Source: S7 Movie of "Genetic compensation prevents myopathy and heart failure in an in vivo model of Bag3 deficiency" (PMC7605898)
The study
The authors use CRISPR/Cas9 to delete 19 nucleotides in zebrafish bag3, a co-chaperone gene linked to human heart and skeletal muscle disease. They study heart and muscle structure and function in the embryos, and use morpholinos (antisense oligonucleotides injected at the one-cell stage) to knock down other genes in them.

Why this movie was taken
It is one of a set of touch evoked assays, a test of motility. The embryos are homozygous bag3-/- mutants injected with a morpholino against upf1, a gene needed for nonsense-mediated mRNA decay. The assay is done at 72 hours post fertilization: embryos lying in a dish are touched with a needle tip (the dark pointed object) and their response is watched. It is a single plain transmitted-light view with no fluorescent marker. The paper says such movies last 10 to 30 s; the frame interval and scale are not given, and no clock or scale bar is visible in the first and last frames.

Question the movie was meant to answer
How, if at all, do these embryos respond when touched by the needle?

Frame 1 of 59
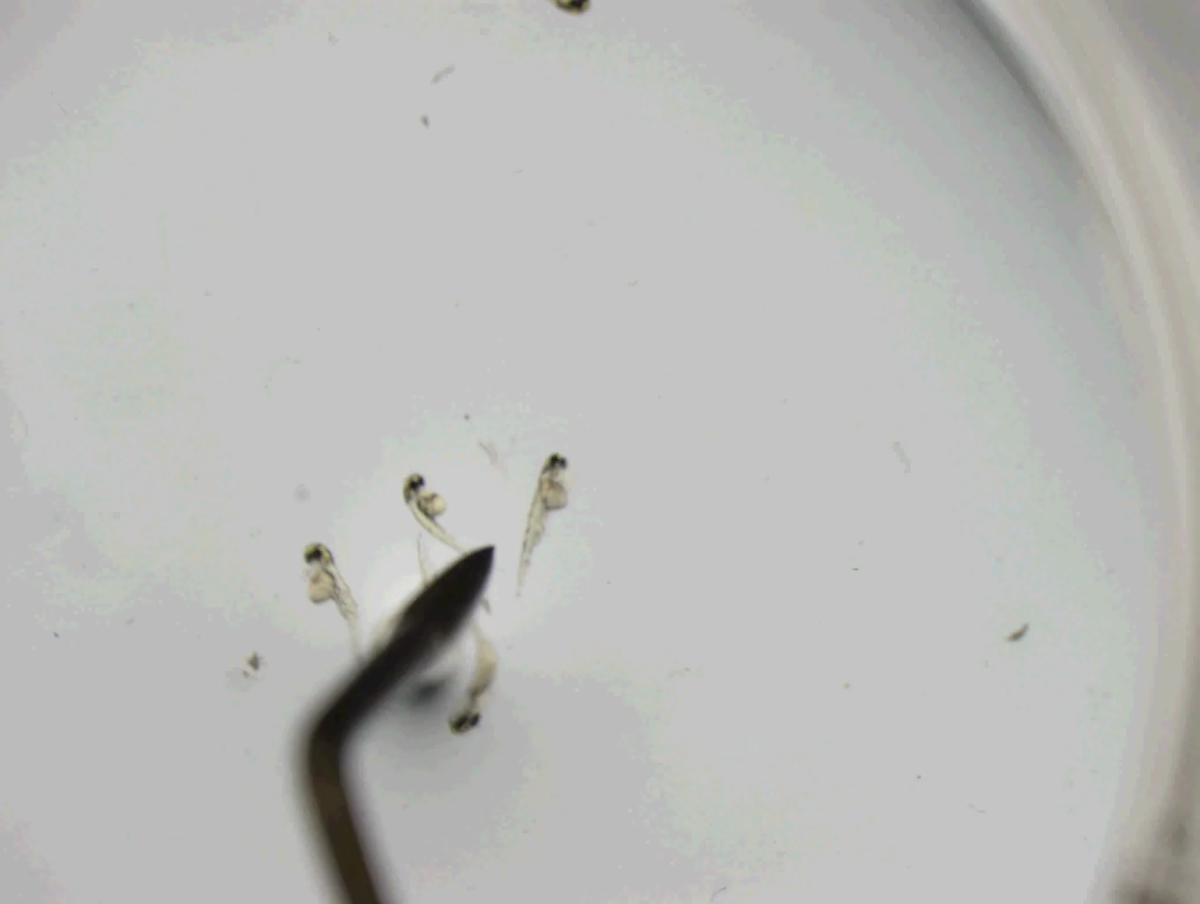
Each embryo should by now carry a complete escape circuit, and the needle is about to test it from skin to muscle. In wild-type zebrafish at this age, touch on the trunk or tail excites Rohon-Beard and dorsal root ganglion neurons, while touch on the head excites trigeminal neurons. Hindbrain reticulospinal cells, including the Mauthner cells, and spinal circuits then drive motor neurons, and the fast muscle bends the body sharply before the fish swims off.

Bag3 acts at the output end: with Hsp70 and small heat shock proteins, it helps clear damaged proteins from the loaded Z-discs of muscle. A 19-nucleotide deletion shifts the reading frame, so the mutant mRNA is probably a target of nonsense-mediated decay. In other zebrafish mutants, such decay can raise expression of related genes (PMC11164851), so knocking down upf1 probably tests whether compensation of this kind protects bag3-/- muscle. Whether Upf1 is needed is disputed: in leg1 mutants compensation required Upf3a instead (PMC10300044).

Four embryos lie clustered around the needle with pigmented eyes, bulky yolk and slender, straight or gently curved tails; a dark object cut off by the edge of the view may be a fifth. Several appear to rest on their sides, as normal larvae often do before the swim bladder inflates. The needle hides some tails, so contact is uncertain, and one frame cannot distinguish rest from paralysis.

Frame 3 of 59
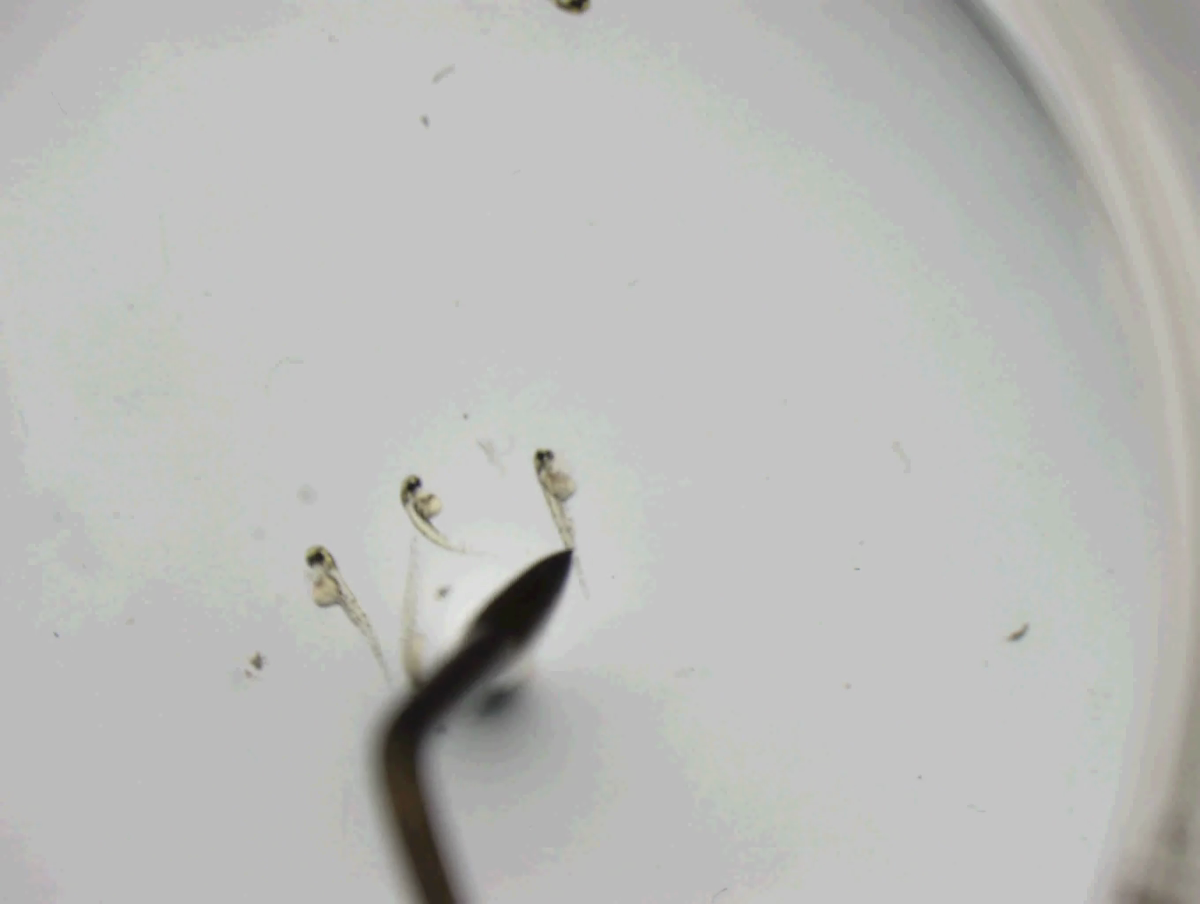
No embryo makes an active escape yet, although the needle tip reaches the tail of one of them. That embryo pivots as a nearly straight rod: its tail swings about 35 degrees with the tip, from one side to the other, while its head shifts slightly the opposite way. This is how a passive body turns about its middle when pushed at one end; a C-shaped escape bend would instead bring head and tail toward each other. Its skin's touch-sensitive neurons should have been excited, so failure could lie in sensory, neural or muscle steps, or the response may simply not have come yet.

The embryo partly hidden by the needle shows a blurred, curved outline at frame 2 and only a pale, straight tail on the other side of the shaft at frame 3. This is weak evidence of contraction. The outline wraps around both sides of the shaft and changes as the needle moves, so the curved water surface around the needle is probably bending its image. The other two embryos near the needle barely move.

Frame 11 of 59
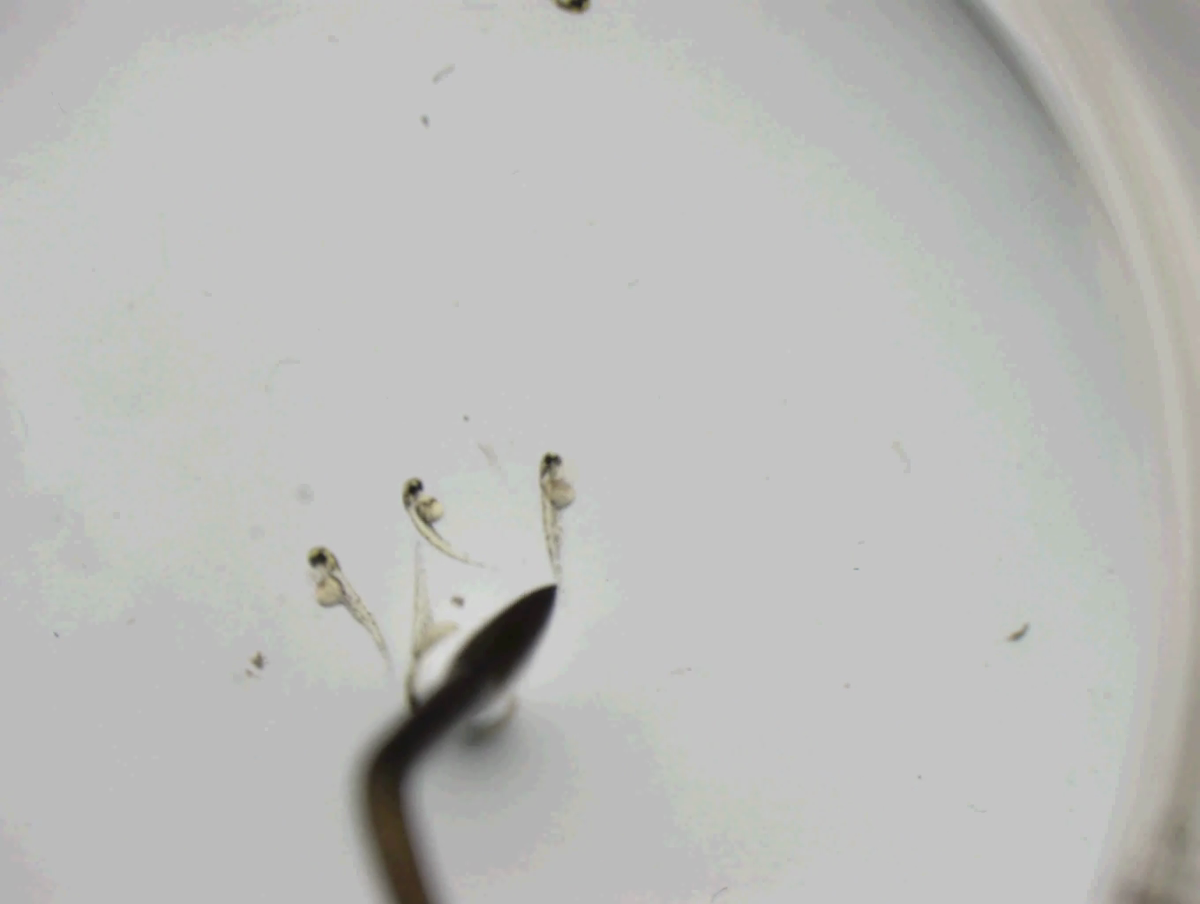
The touched embryo does not escape, even when the needle comes back to its tail. The tail stays nearly straight when the tip lifts away, then swings sideways with the tip on renewed contact, while the head shifts only slightly. In wild-type larvae, tail touch evokes a sharp bend within tens of milliseconds and then swimming; a bend could fall between frames, but an escape swim would leave the body somewhere else. Weak or damaged fast muscle would explain this and fits loss of Bag3 at the Z-discs, but failed touch sensing or motor drive would look the same.

The embryo under the shaft still gives no evidence about its muscle. Its pale, arched outlines come and go as the needle moves, and its tail looks straight whenever it lies clear of the shaft, so refraction at the curved water surface remains the likely cause. The two untouched embryos show no clear bend or swimming.

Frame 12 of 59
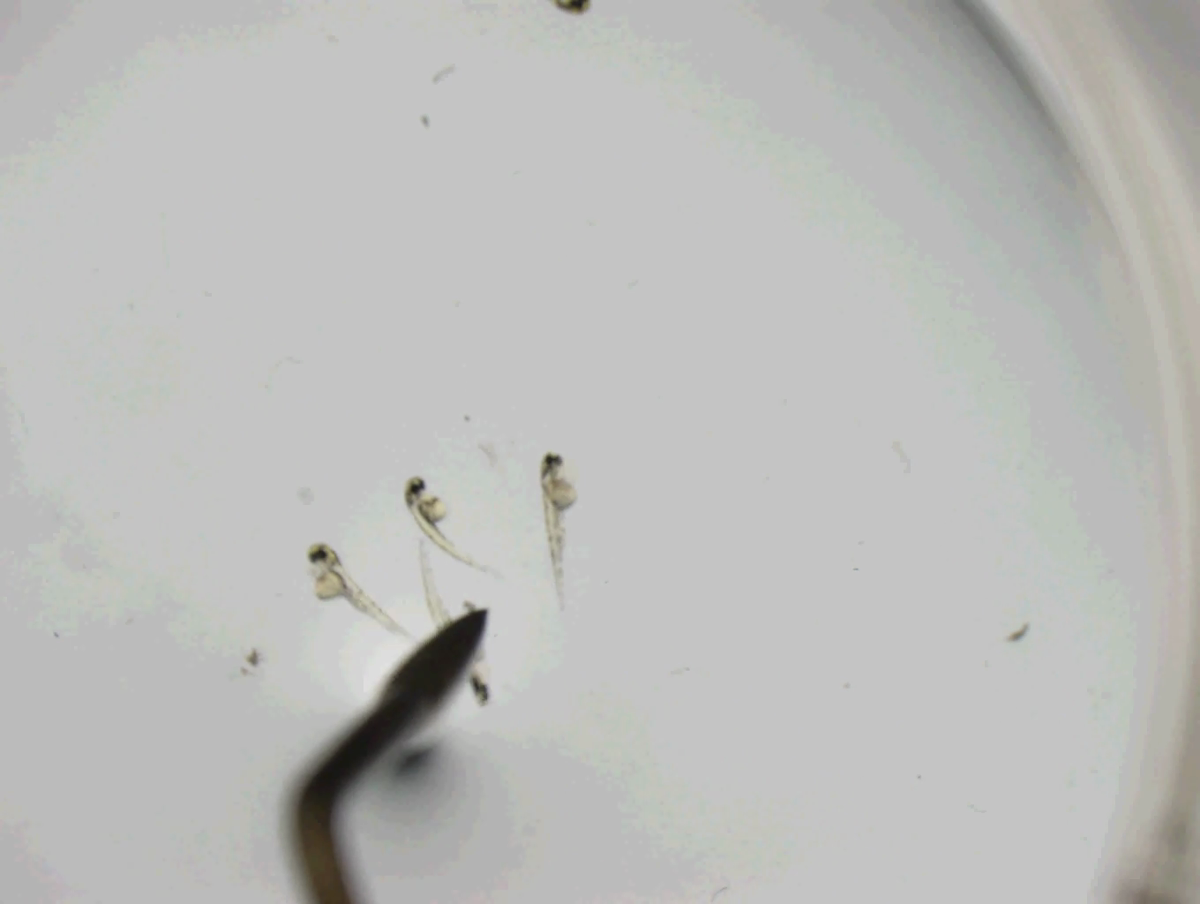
The embryo whose tail was touched still makes no escape. With the needle withdrawn, it lies in nearly the same place, its head unmoved and its trunk and tail almost straight. A wild-type larva would normally have swum away, so a swim merely delayed since the last touch now looks less likely, though a brief bend between frames cannot be excluded.

The embryo under the shaft now shows its dark eyes on one side of the needle and a slender, gently curved tail on the other. The arched outlines vanish as the needle shifts, which strengthens the case that refraction at the water surface produced them and that this fish was not bending strongly. The tip now lies over its trunk, but contact is not certain.

The neighbour nearest the shaft swings its tail toward the needle while its head hardly moves. Water drawn along by the needle or refraction probably explains this, although a weak contraction remains possible; no swimming follows.

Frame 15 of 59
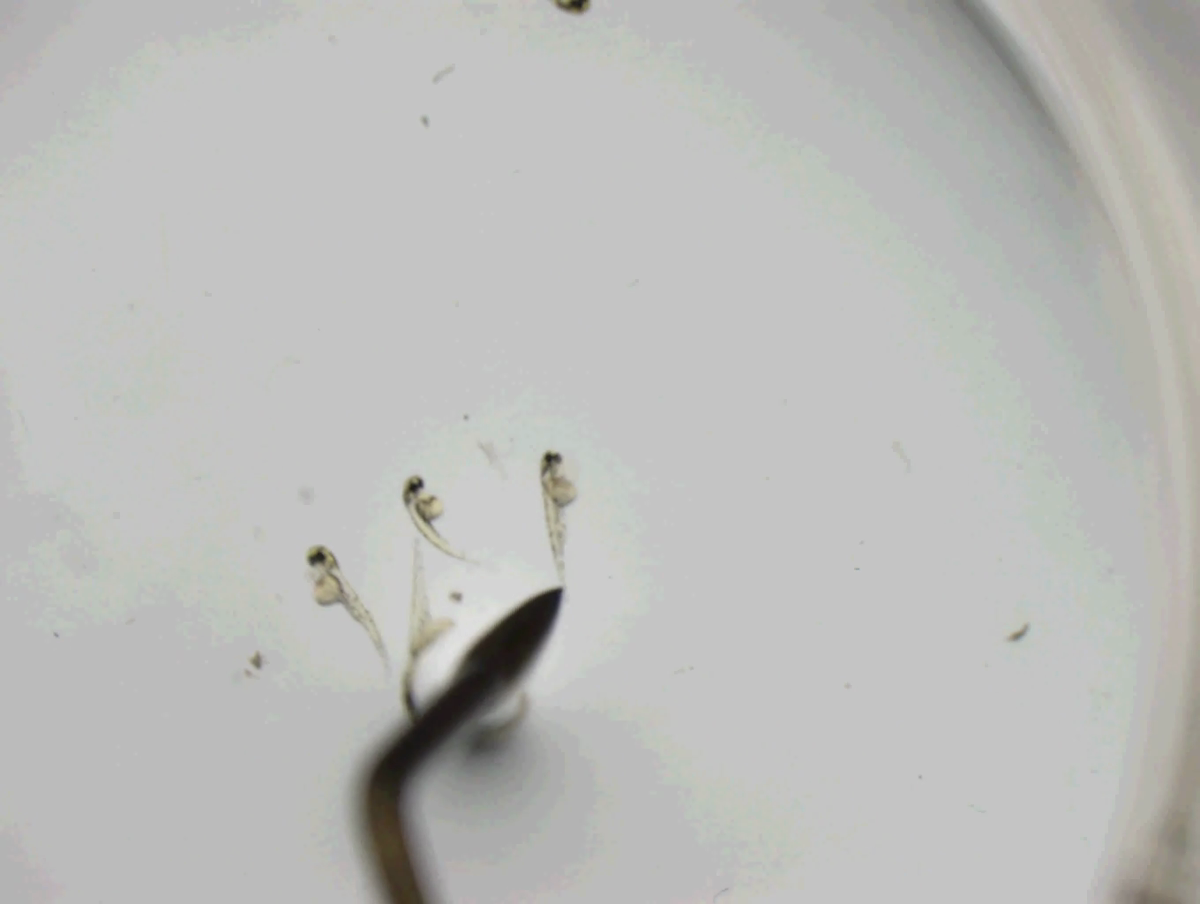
No embryo produces an escape, and the one with the nearly straight body now faces another tail touch. The needle tip moves back to the end of its tail and appears to meet it only in this last frame, while head, yolk and trunk stay in place. In wild-type larvae, touch-sensitive neurons in the tail skin trigger a bend within tens of milliseconds. If the 59 frames cover the stated 10 to 30 s, they lie roughly 0.2 to 0.5 s apart, so a response to this contact may not have been recorded yet.

The embryo under the shaft again appears as pale arcs that curve around both sides of the needle and shift with it. These are images bent by the water surface rather than a body bend, so they say nothing about its muscle. The neighbour's tail swings away from the shaft as the needle moves, then stays put; this fits water motion or refraction better than rhythmic swimming, though a weak contraction remains possible.

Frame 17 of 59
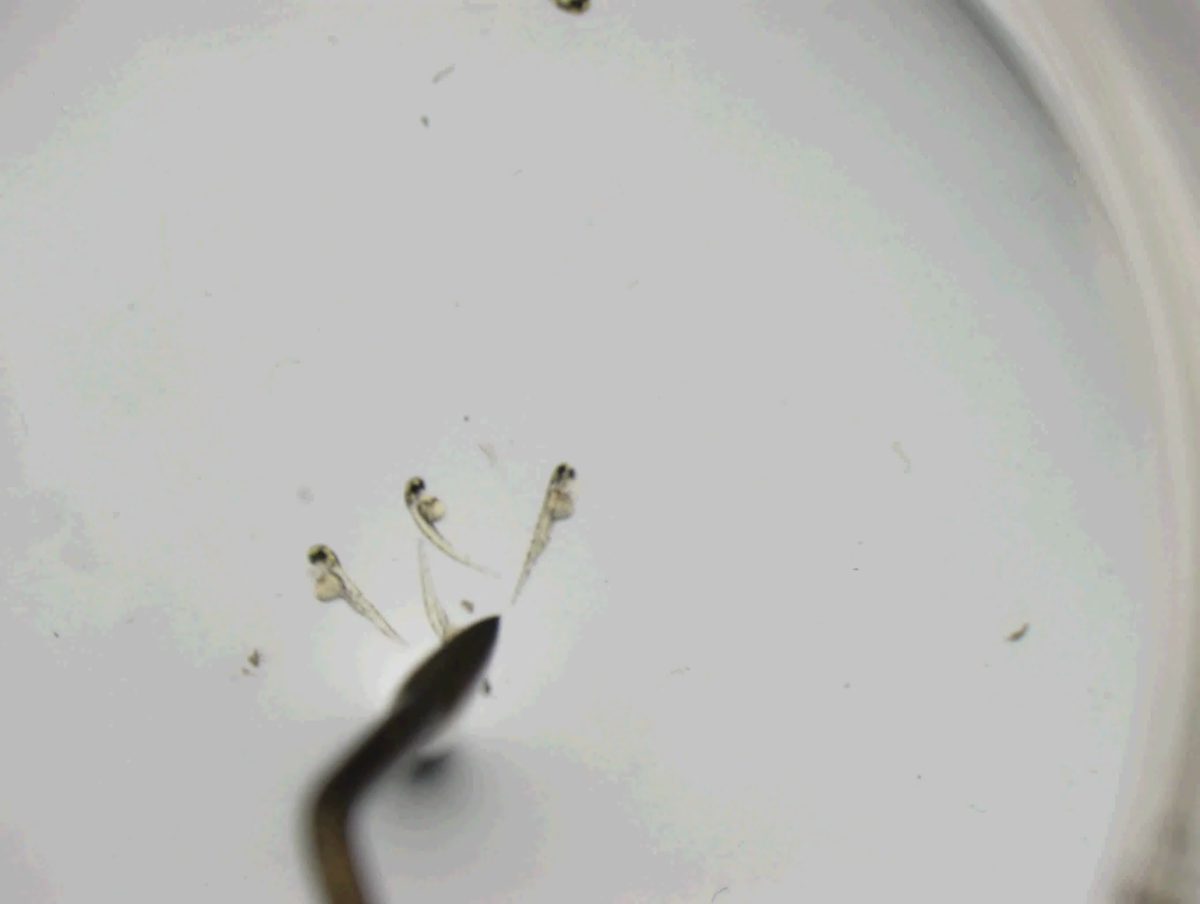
The straight-bodied embryo still does not escape, which answers the tail touch left open at frame 15. One frame later its body is unchanged. Its tail then swings across only as the needle sweeps the same way, while its head shifts slightly in the opposite direction. The trunk stays nearly straight, so the fish turns as a whole about the yolk region, as a passive body would when its tail is dragged. Both eyes now show, so it probably also rolled a little about its long axis. An active escape would normally start with a C-shaped bend and carry the fish away; a weak or very brief contraction cannot be excluded.

The embryo under the shaft briefly shows its eyes, yolk and tail in one almost straight line before the needle covers its front half again, further evidence that the arcs were refraction. The other two keep their heads still, and their tail tips shift only as the needle passes, probably through water drag or refraction.

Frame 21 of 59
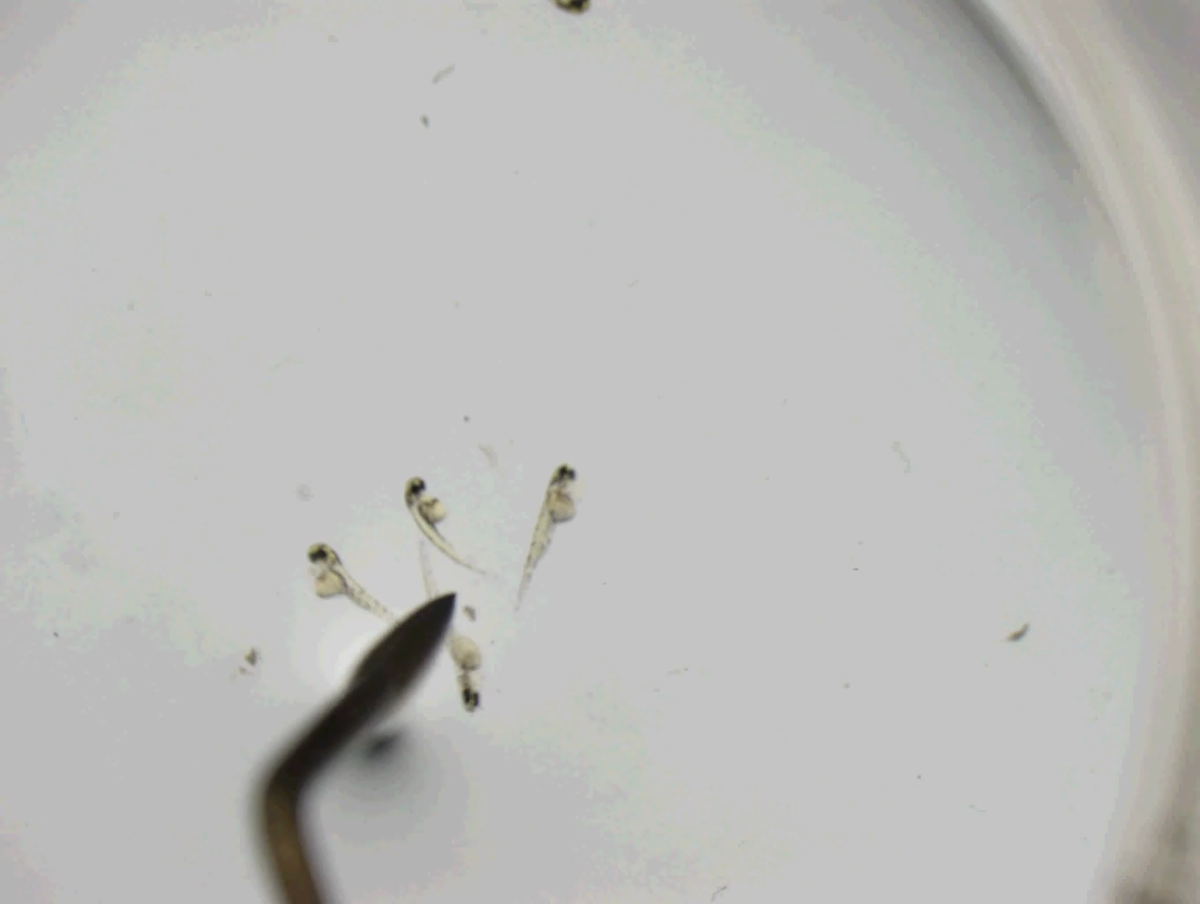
The straight-bodied embryo still does not escape after its tail was swept. As the needle leaves, its tail stays roughly where it was pushed, with only a slight shift of the tip, and its head, yolk and trunk hold their places. With several frames now elapsed, a merely delayed swim after that sweep looks less likely, although a contraction shorter than the frame interval could be missed.

The embryo under the shaft comes into view with its eyes, yolk and tail nearly in line, so its body axis is close to straight and shows no C-bend. The needle moves over its trunk and over the tail end of a neighbour, yet neither fish bends visibly or swims off. Because contact is uncertain for these two, their stillness is weaker evidence than the clear failure of the swept fish. It is compatible with a defect shared across these embryos, probably in muscle, but does not separate weak muscle from poor sensing or motor drive.

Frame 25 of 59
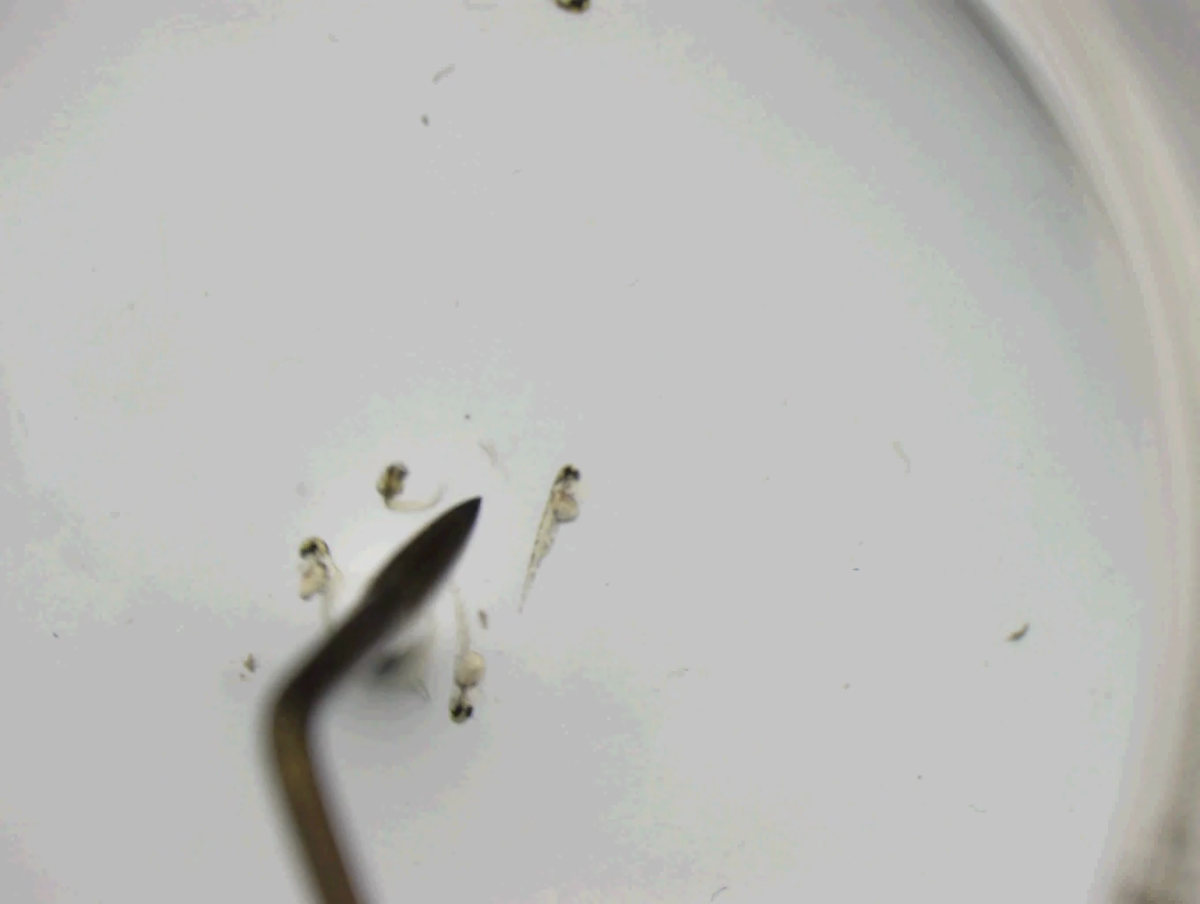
The gently curved embryo just beyond the needle tip now gives the best sign so far that some sensory, motor and muscle function remains. The tip first swings its tail aside while its head stays in place, as passive pushing would do, and the fish then holds its new pose for two more frames despite the tip lying at its tail. Then, between frames 24 and 25, its trunk and tail curl into a hook and its head turns and shifts slightly away. The curve bulges toward the needle, unlike the arcs that wrapped around it, and the front end turns too, so an active, C-like contraction is likely. The needle also advances in that frame, however, so pushing plus refraction could still produce part or all of it.

No swim has followed yet. The straight-bodied embryo stays in place, and the neighbour's apparent tail bend beside the shaft is probably drag or refraction.

